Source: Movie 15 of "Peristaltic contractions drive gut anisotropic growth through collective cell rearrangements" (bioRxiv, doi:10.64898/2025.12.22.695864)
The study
The authors culture pieces of the caecum, a paired straight gut tube, from chicken embryos, alter its peristaltic contractions with drugs or optogenetics, and examine tissue growth and the behaviour of circular smooth muscle cells.

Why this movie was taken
It is a magnified live view of a smooth muscle cell chosen for following cell division, in a fragment of the proximal caecum (P2) taken at embryonic day 10 and cultured with nifedipine (30 µM), an L-type calcium channel blocker used to arrest peristalsis. A separate movie shows the DMSO control. Cells were labelled mosaically by electroporation: GAP-Orange (red) shows cell shape and H2B-EGFP (green) marks nuclei; overlap looks yellow to orange. Single panel, widefield fluorescence, viewed from the side of the tube. Printed arrows: vertical is the circumferential axis, horizontal the longitudinal gut axis. Images were acquired every 10 min; the printed clock runs from 0 to 80 min. No scale bar is visible in the frames supplied.

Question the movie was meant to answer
How does a smooth muscle cell divide under nifedipine, and how is the division oriented relative to the gut axes?

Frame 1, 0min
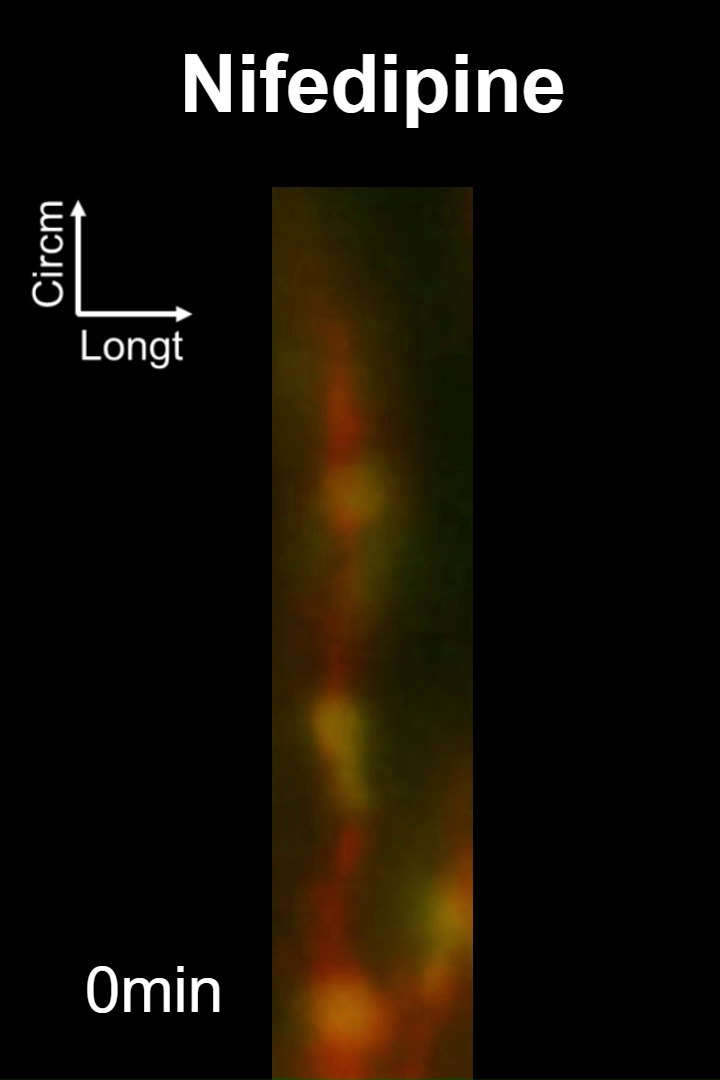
The circular smooth muscle of the embryonic caecum is a sleeve of spindle-shaped cells whose long axes wrap around the tube. Normally, calcium entering through L-type channels activates myosin via calmodulin and myosin light chain kinase, so the cells shorten together and squeeze the lumen as peristalsis. At embryonic day 10 these cells already contract but can still divide. Nifedipine closes the channels, which should remove both the calcium transients and the cyclic strain. The experiment asks how a cell divides without them: along its own circumferential axis, adding cells around the ring, or turned toward the longitudinal axis, adding cells along the gut.

At the start the labelled cells appear to be in interphase and aligned with the ring. GAP-Orange traces thin processes running circumferentially between H2B-EGFP nuclei, forming a nearly continuous file. Mosaic labelling leaves unlabelled neighbours dark, and the widefield blur hides where one cell ends and the next begins. The middle nucleus is elongated and only slightly tilted from the circumferential axis, as expected in a stretched spindle cell, while the nuclei above and below it look rounder. Roundness alone does not show mitotic entry, since no condensed chromosomes or metaphase plate can be resolved, so which cell will divide is still open.

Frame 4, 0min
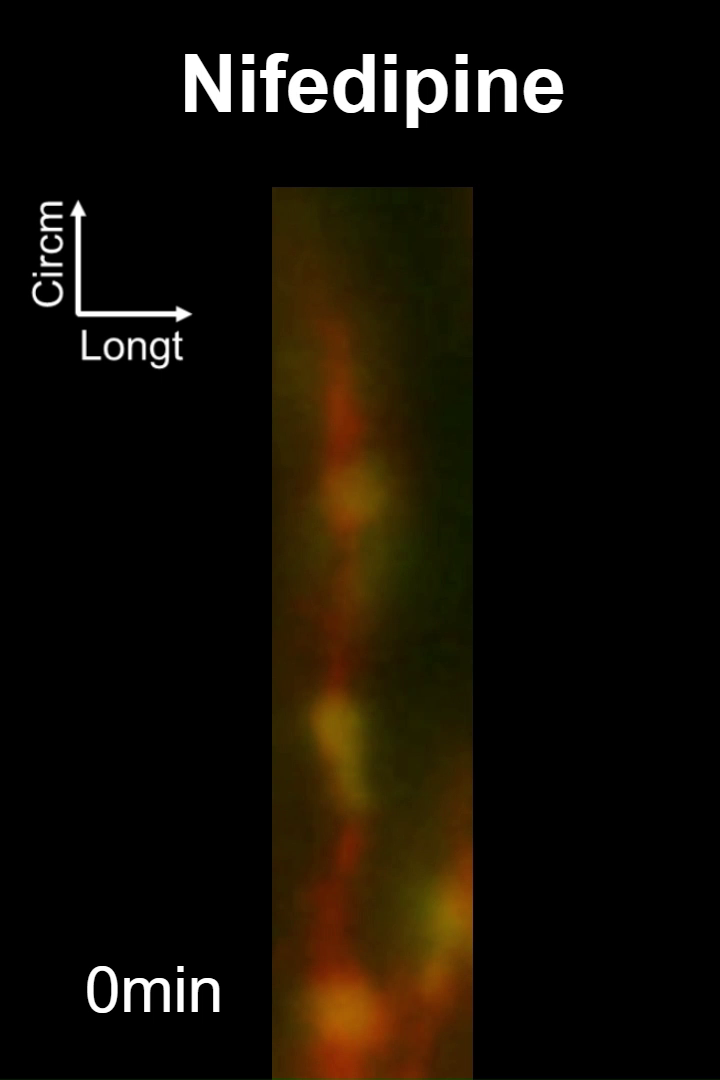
The muscle cells have not visibly changed, and no biological time has passed. The clock still reads 0 min, so this is the same acquisition held on screen: the H2B-EGFP nuclei keep their shapes and spacing, and the GAP-Orange processes keep their circumferential course.

This stillness is therefore not evidence that nifedipine has silenced the muscle. Even the real 10-minute sampling would be too sparse to follow individual contractions, which in embryonic gut typically pass within seconds to a minute or so, so the arrest of peristalsis has to be taken from the treatment. The same interval can still catch a division, because mitosis in vertebrate cells usually takes about 30 to 60 minutes, though brief steps such as anaphase could fall between frames. Which cell will divide remains open.

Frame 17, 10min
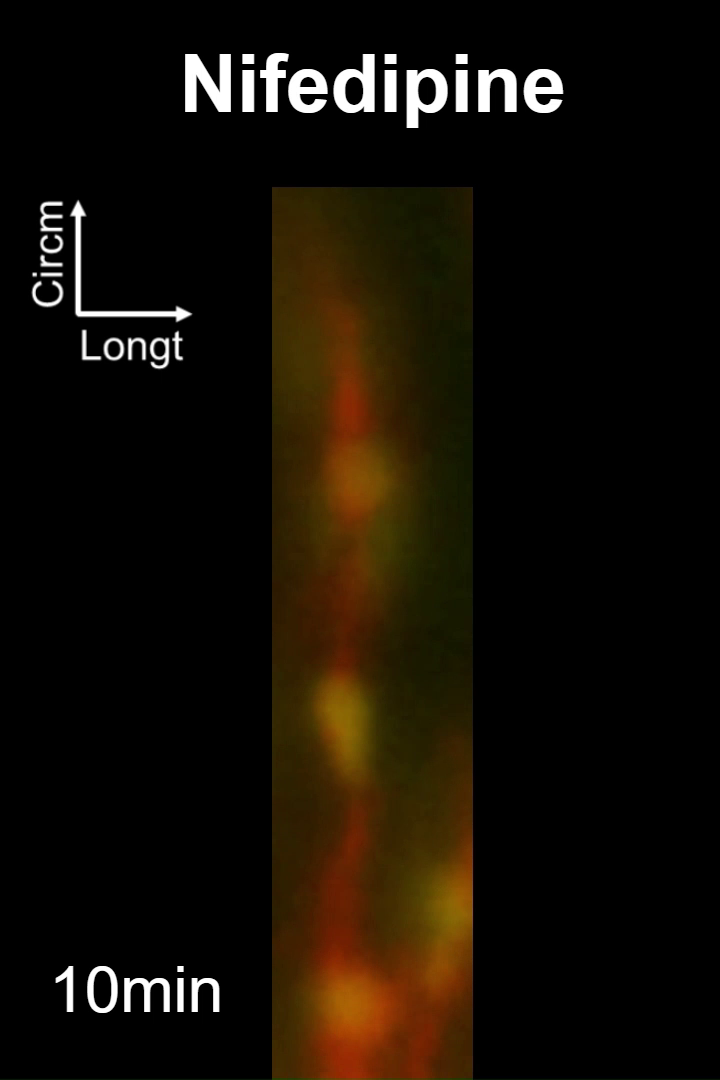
The middle muscle cell may be starting to draw in around its nucleus, but mitotic entry is not established. All the labelled nuclei shift the same way along the ring, which points to slow tissue movement or stage drift. The middle one moves slightly further than those above and below, and its tapered end looks a little shorter and fuller. GAP-Orange also overlaps its H2B-EGFP more evenly, as it would if cytoplasm and membrane were gathering around the nucleus. A small change in focus or tilt could look the same.

If this is early prophase, the chromatin would be condensing while the cell loosens its adhesions and builds cortical tension. That rounding uses RhoA and Rho kinase to activate myosin, so blocking L-type channels need not prevent it. The cell still keeps thin circumferential processes, so its interphase axis persists. No metaphase plate or separated chromosomes can be seen, so division orientation cannot yet be read.

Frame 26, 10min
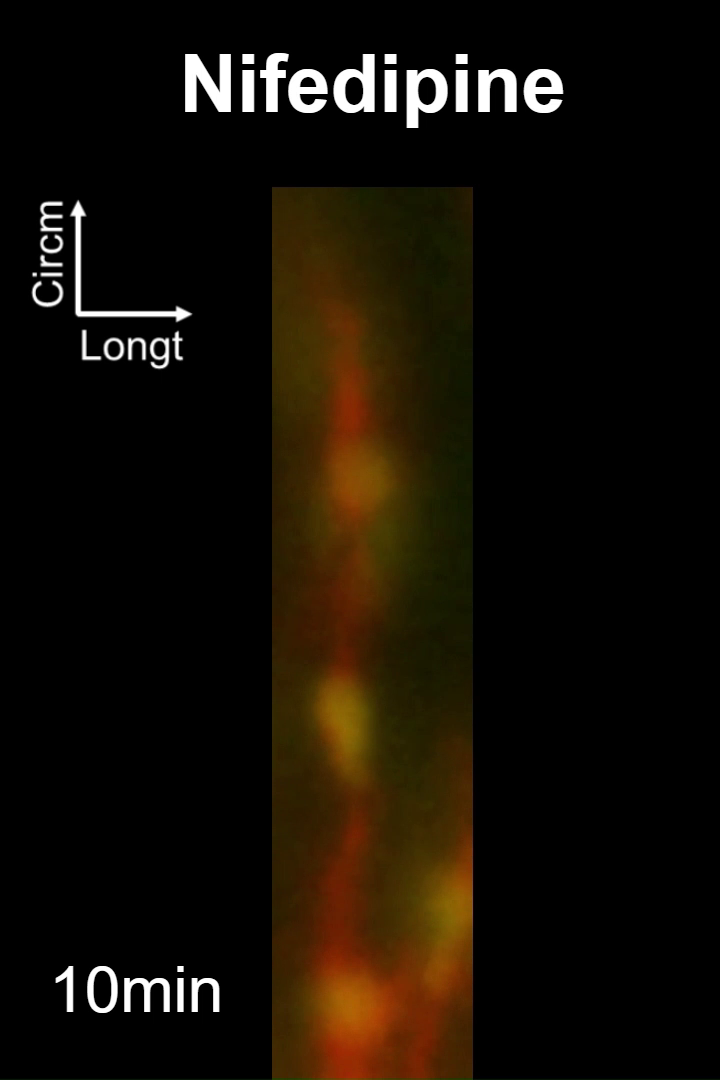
The muscle cells show no new behaviour here, because the clock still reads 10 min and this is the same acquisition held on screen. The middle cell's H2B-EGFP nucleus keeps its tapered, slightly tilted outline, and the GAP-Orange processes on either side keep their circumferential course, so the possible drawing-in noted earlier is neither strengthened nor weakened.

The next acquisition offers a real test. If the cell is entering mitosis, its chromatin should compact into a smaller, brighter H2B-EGFP mass and its body should round up around it; if the earlier change was only tilt or focus, the nucleus should stay long and evenly filled. For now the nucleus still lies close to the ring axis. That describes the interphase shape the cell would carry into division, and in other tissues such shape often biases the spindle, but it does not show where this cell's spindle will point.

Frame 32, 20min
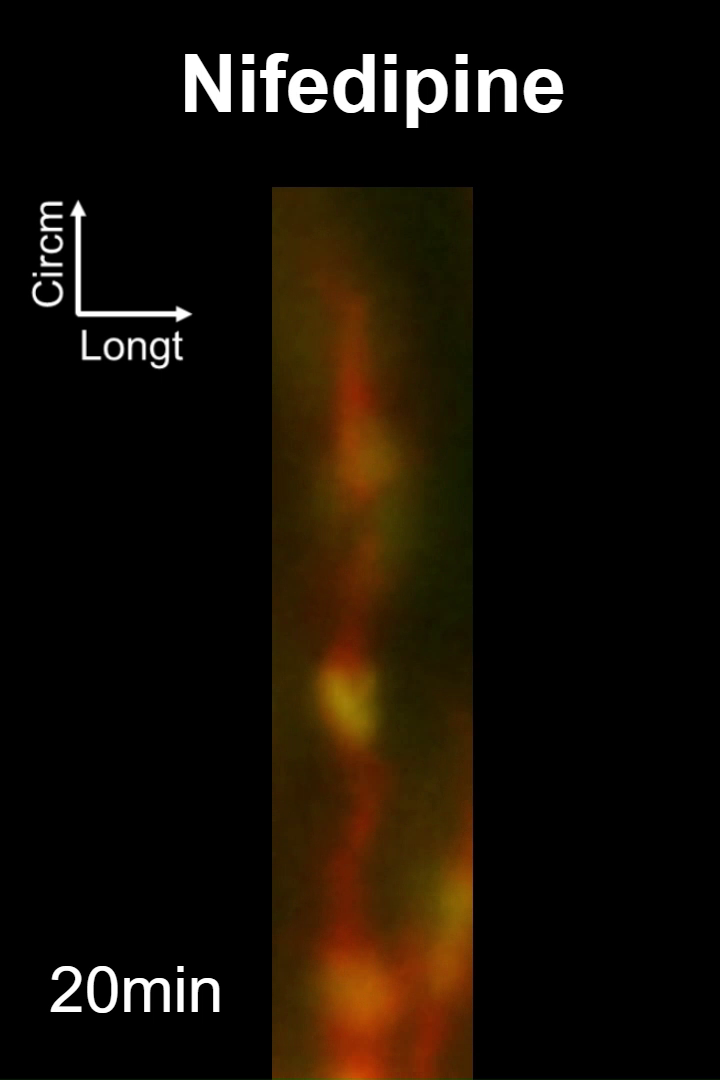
The middle muscle cell is now probably entering mitosis. Its H2B-EGFP mass has become shorter along the ring and somewhat brighter, as expected when condensin packs chromatin into chromosomes, and it has lost much of its tapered end. The labelled nuclei above and below do not brighten in the same way, which argues against a general focus change, although a local tilt of this nucleus remains possible. All three shift along the ring by a similar amount, so that movement still looks like tissue movement or drift.

The cell has not fully rounded. GAP-Orange still shows circumferential processes on both sides, so it may be compacting around its nucleus while keeping its attachments.

The brightest chromatin now lies obliquely between the two gut axes. If this were a metaphase plate, the spindle would lie across it, but an obliquely lying prophase nucleus would look the same in this blur. Division orientation must wait for the chromosomes to separate.

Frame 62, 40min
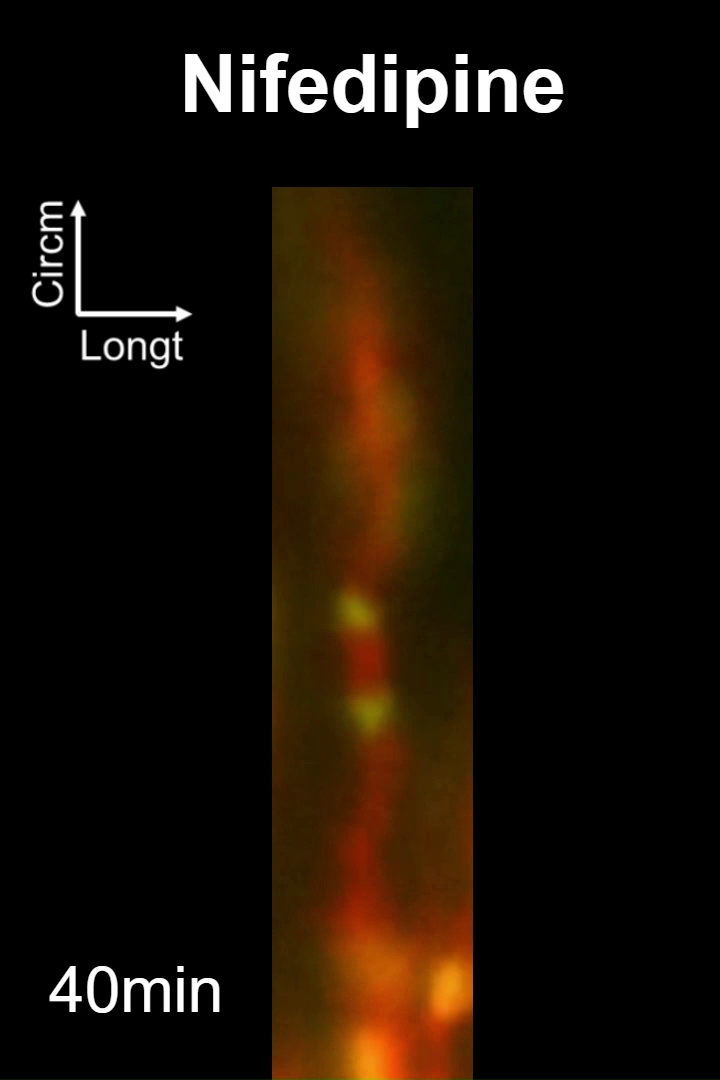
The middle muscle cell has divided its chromosomes along the ring, so this cell could complete chromosome segregation and place its spindle circumferentially in nifedipine. At 30 min its H2B-EGFP formed a compact bar along the longitudinal axis, a metaphase plate seen edge-on. GAP-Orange shows that the body had swollen around the plate, to about a third wider than at the start, while labelled processes still ran circumferentially on both sides; the cell therefore rounded only partly. By 40 min two sister masses lay apart along the circumferential axis, about one and a half plate-lengths from each other, with their connecting line tilted only about 8 degrees, and the body had slimmed again. The oblique chromatin at 20 min was therefore probably a prophase nucleus or still congressing, and did not predict the division axis.

Anaphase onset fell within one 10-minute interval. Presumably the APC/C released cohesin, and kinetochore microtubule shortening and spindle elongation pulled the sisters apart. GAP-Orange fills the gap without a clear furrow, so cytokinesis is unproven. In 3D collagen, other mammalian cells also stay elongated through mitosis, and their long axis predicts the division axis (PMC4872764). Retained shape could guide this spindle in the same way without cyclic contraction, but some processes may belong to labelled neighbours, and one division cannot show how general this is.

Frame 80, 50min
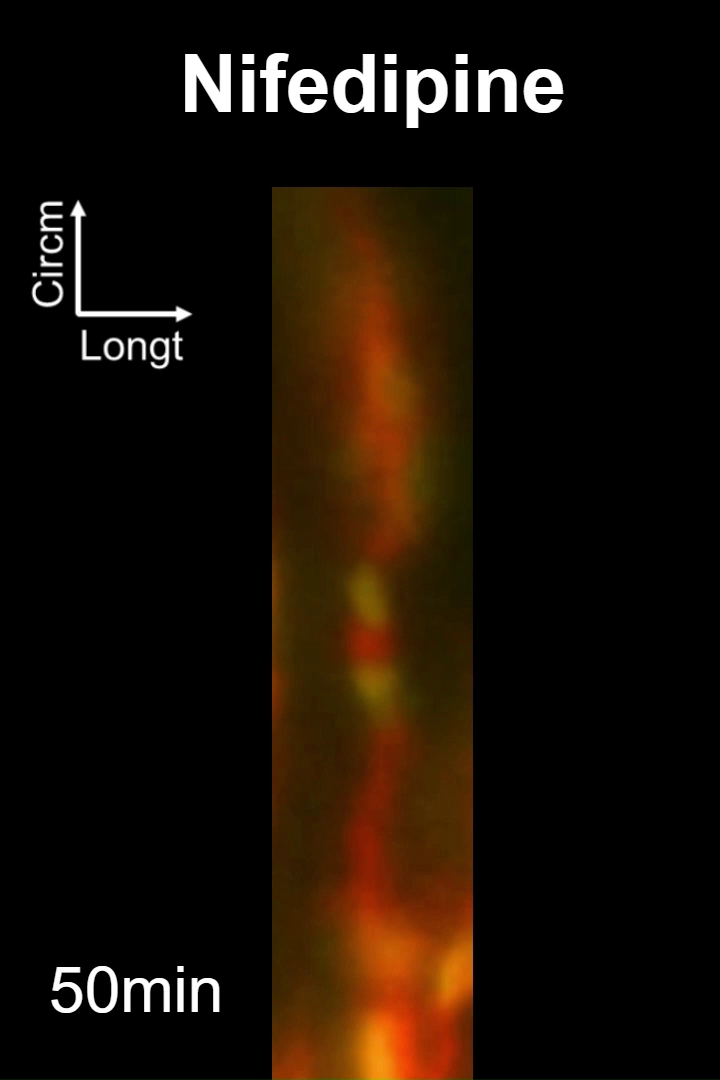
The dividing muscle cell has passed into telophase, and its two daughter nuclei are re-forming in line along the ring. Each H2B-EGFP mass has become longer, softer and dimmer than at 40 min, as expected when chromosomes decondense and a nuclear envelope reassembles around them as Cdk1 activity falls, although some dimming could be focus. The upper nucleus in particular now stretches along the circumferential axis, so it is already regaining a spindle-cell shape.

The sisters have stopped separating. Their centres are slightly closer, even allowing for the shared shift of the neighbouring cells, perhaps because the spindle is disassembling and the elongated cell is relaxing. The line between them remains within about 10 degrees of the ring axis, so the orientation set at anaphase has held under nifedipine.

GAP-Orange forms a short, dense band between the nuclei. This could be the daughters' apposed new membranes, but no constriction is resolved, so cytokinesis remains unproven.

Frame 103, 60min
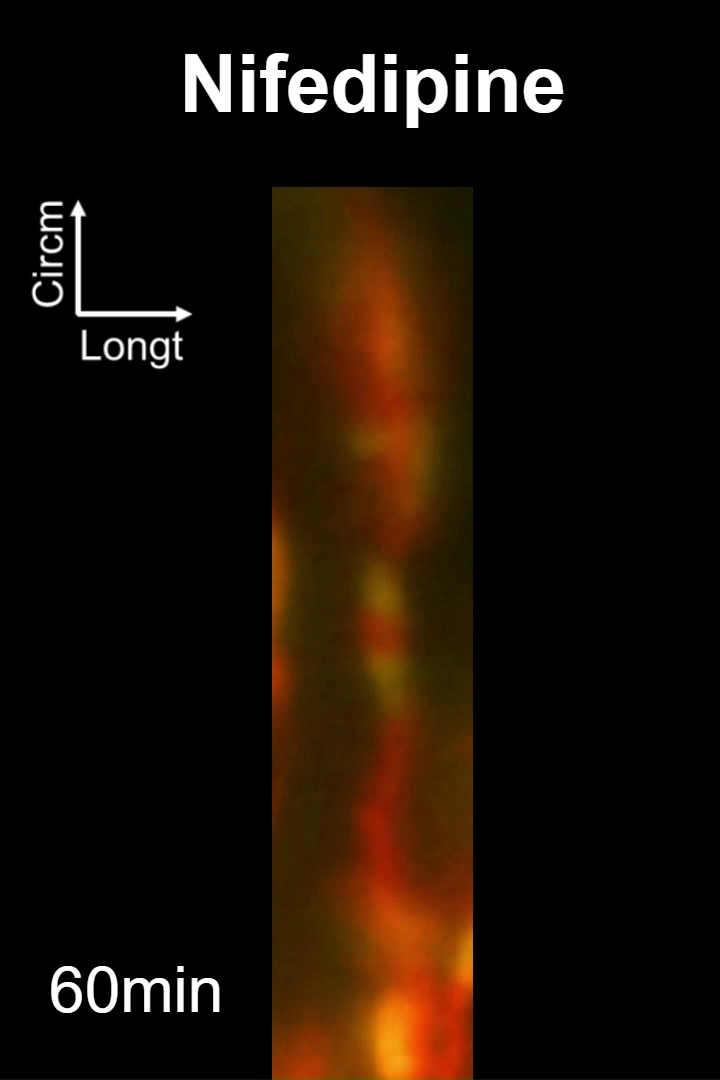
The two daughters are settling back into interphase shape while drawing closer together in line along the ring. The lower H2B-EGFP mass is a little fainter than at 50 min and has become longer and narrower, tapering circumferentially as the upper one had already begun to do; the upper one is almost as bright as before. This fits continuing chromatin decondensation and nuclear-envelope growth inside a slender cell body.

The sister nuclei are now about a fifth closer than at 40 min. Neighbouring cells shift along the ring together, but the upper daughter largely stays behind, so the approach is not just tissue movement. The nuclei may be recoiling as the spindle disassembles and the cell body relaxes. Along the gut axis the daughters move much as their neighbours do, so they show no migration of their own in that direction.

GAP-Orange still forms a short band between the nuclei, now slightly narrower and dimmer. It could be the daughters' apposed membranes, or cytoplasm still joined by an intercellular bridge; abscission cannot be resolved. The division axis has not turned since anaphase.

A faint transverse H2B-EGFP bar now stands beside the upper labelled strand, where only a diffuse patch lay at 50 min. Its shape and size resemble the first cell's metaphase plate, so a second cell may be in mitosis, though a nucleus coming into focus is not excluded.

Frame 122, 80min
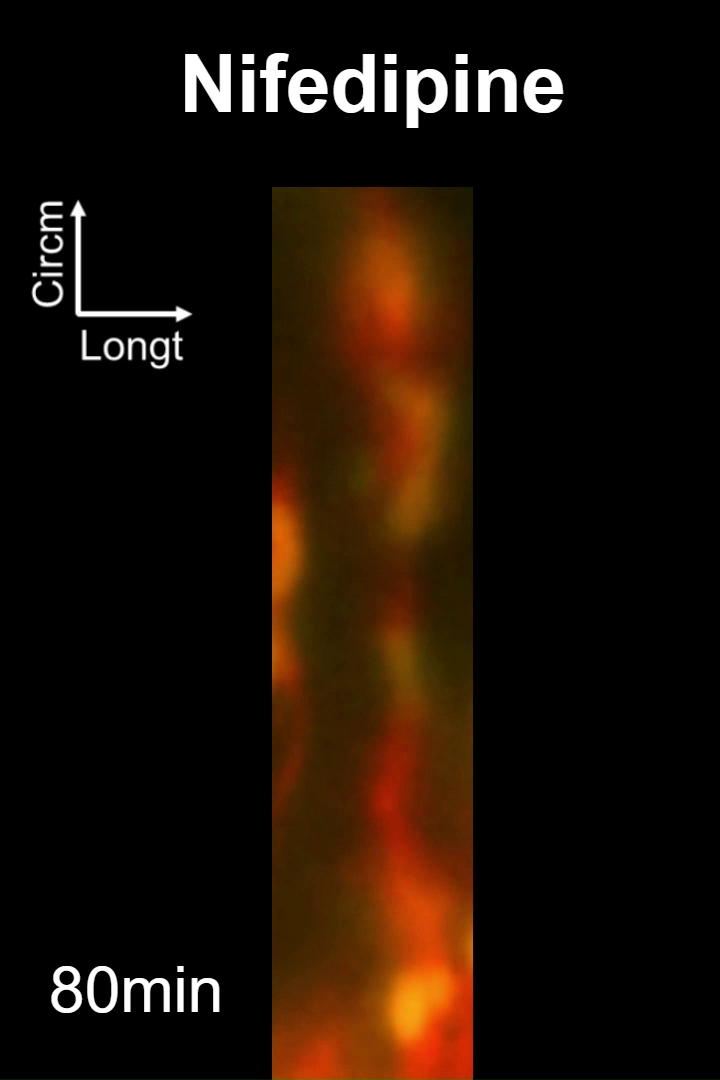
The two daughters have moved apart again along the ring while returning to interphase. By 70 min, with both nuclei still distinct, their centres were about 40% farther apart than at 60 min. The upper one moved well beyond the shared tissue shift, whereas the lower one lagged behind it as its H2B-EGFP nucleus lengthened. This reverses the earlier approach and fits daughters spreading back into spindle shapes, each away from its sister.

By 80 min the lower nucleus is slender and faint. The upper one has probably moved on to the end of the upper labelled strand, but it now merges with that strand's own nucleus, so its final position is uncertain. Between them GAP-Orange thins and at one point falls nearly to background, as it would if the daughters were parting, though defocus is possible and abscission remains unresolved.

The faint transverse bar from 60 min was probably a second metaphase plate. By 70 min two small H2B-EGFP masses lay on either side of its former position, spaced much like the first cell's sisters at 40 min and aligned within about 15 degrees of the circumferential axis. At 80 min the lower remains faintly visible and the upper merges with the strand. A second cell has therefore probably also divided around the ring under nifedipine, so in these cells circumferential orientation does not seem to need ongoing L-type-dependent contraction. Comparing its frequency with the DMSO control requires many more divisions.

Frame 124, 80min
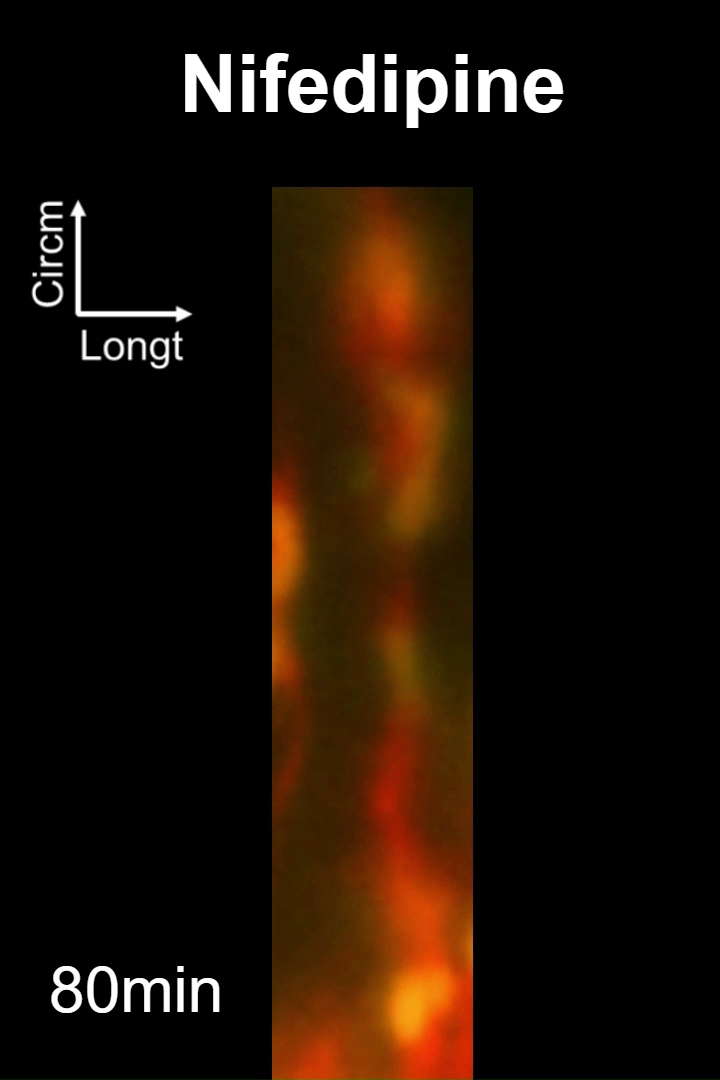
The muscle cells have done nothing new here: the clock still reads 80 min, and this is the same acquisition held on screen. The H2B-EGFP nuclei and GAP-Orange processes keep their positions, so the upper daughter's uncertain final position and the probable second division are neither strengthened nor weakened.

The followed cell divided along the ring, and its daughters were still in file when last distinguishable. That adds cells around the circumference rather than along the gut. One way such divisions could still lengthen the tube is if the daughters later slide past one another or their neighbours and come to lie side by side. No such intercalation is seen within about 40 min of anaphase; the sisters instead spread farther apart along the ring.

Nifedipine should remove ongoing L-type calcium entry but not the cells' existing alignment or adhesions, and some resting tissue tension may remain; any of these could still guide the spindle. Whether contraction changes division angle or later rearrangement needs the DMSO control and longer tracking.

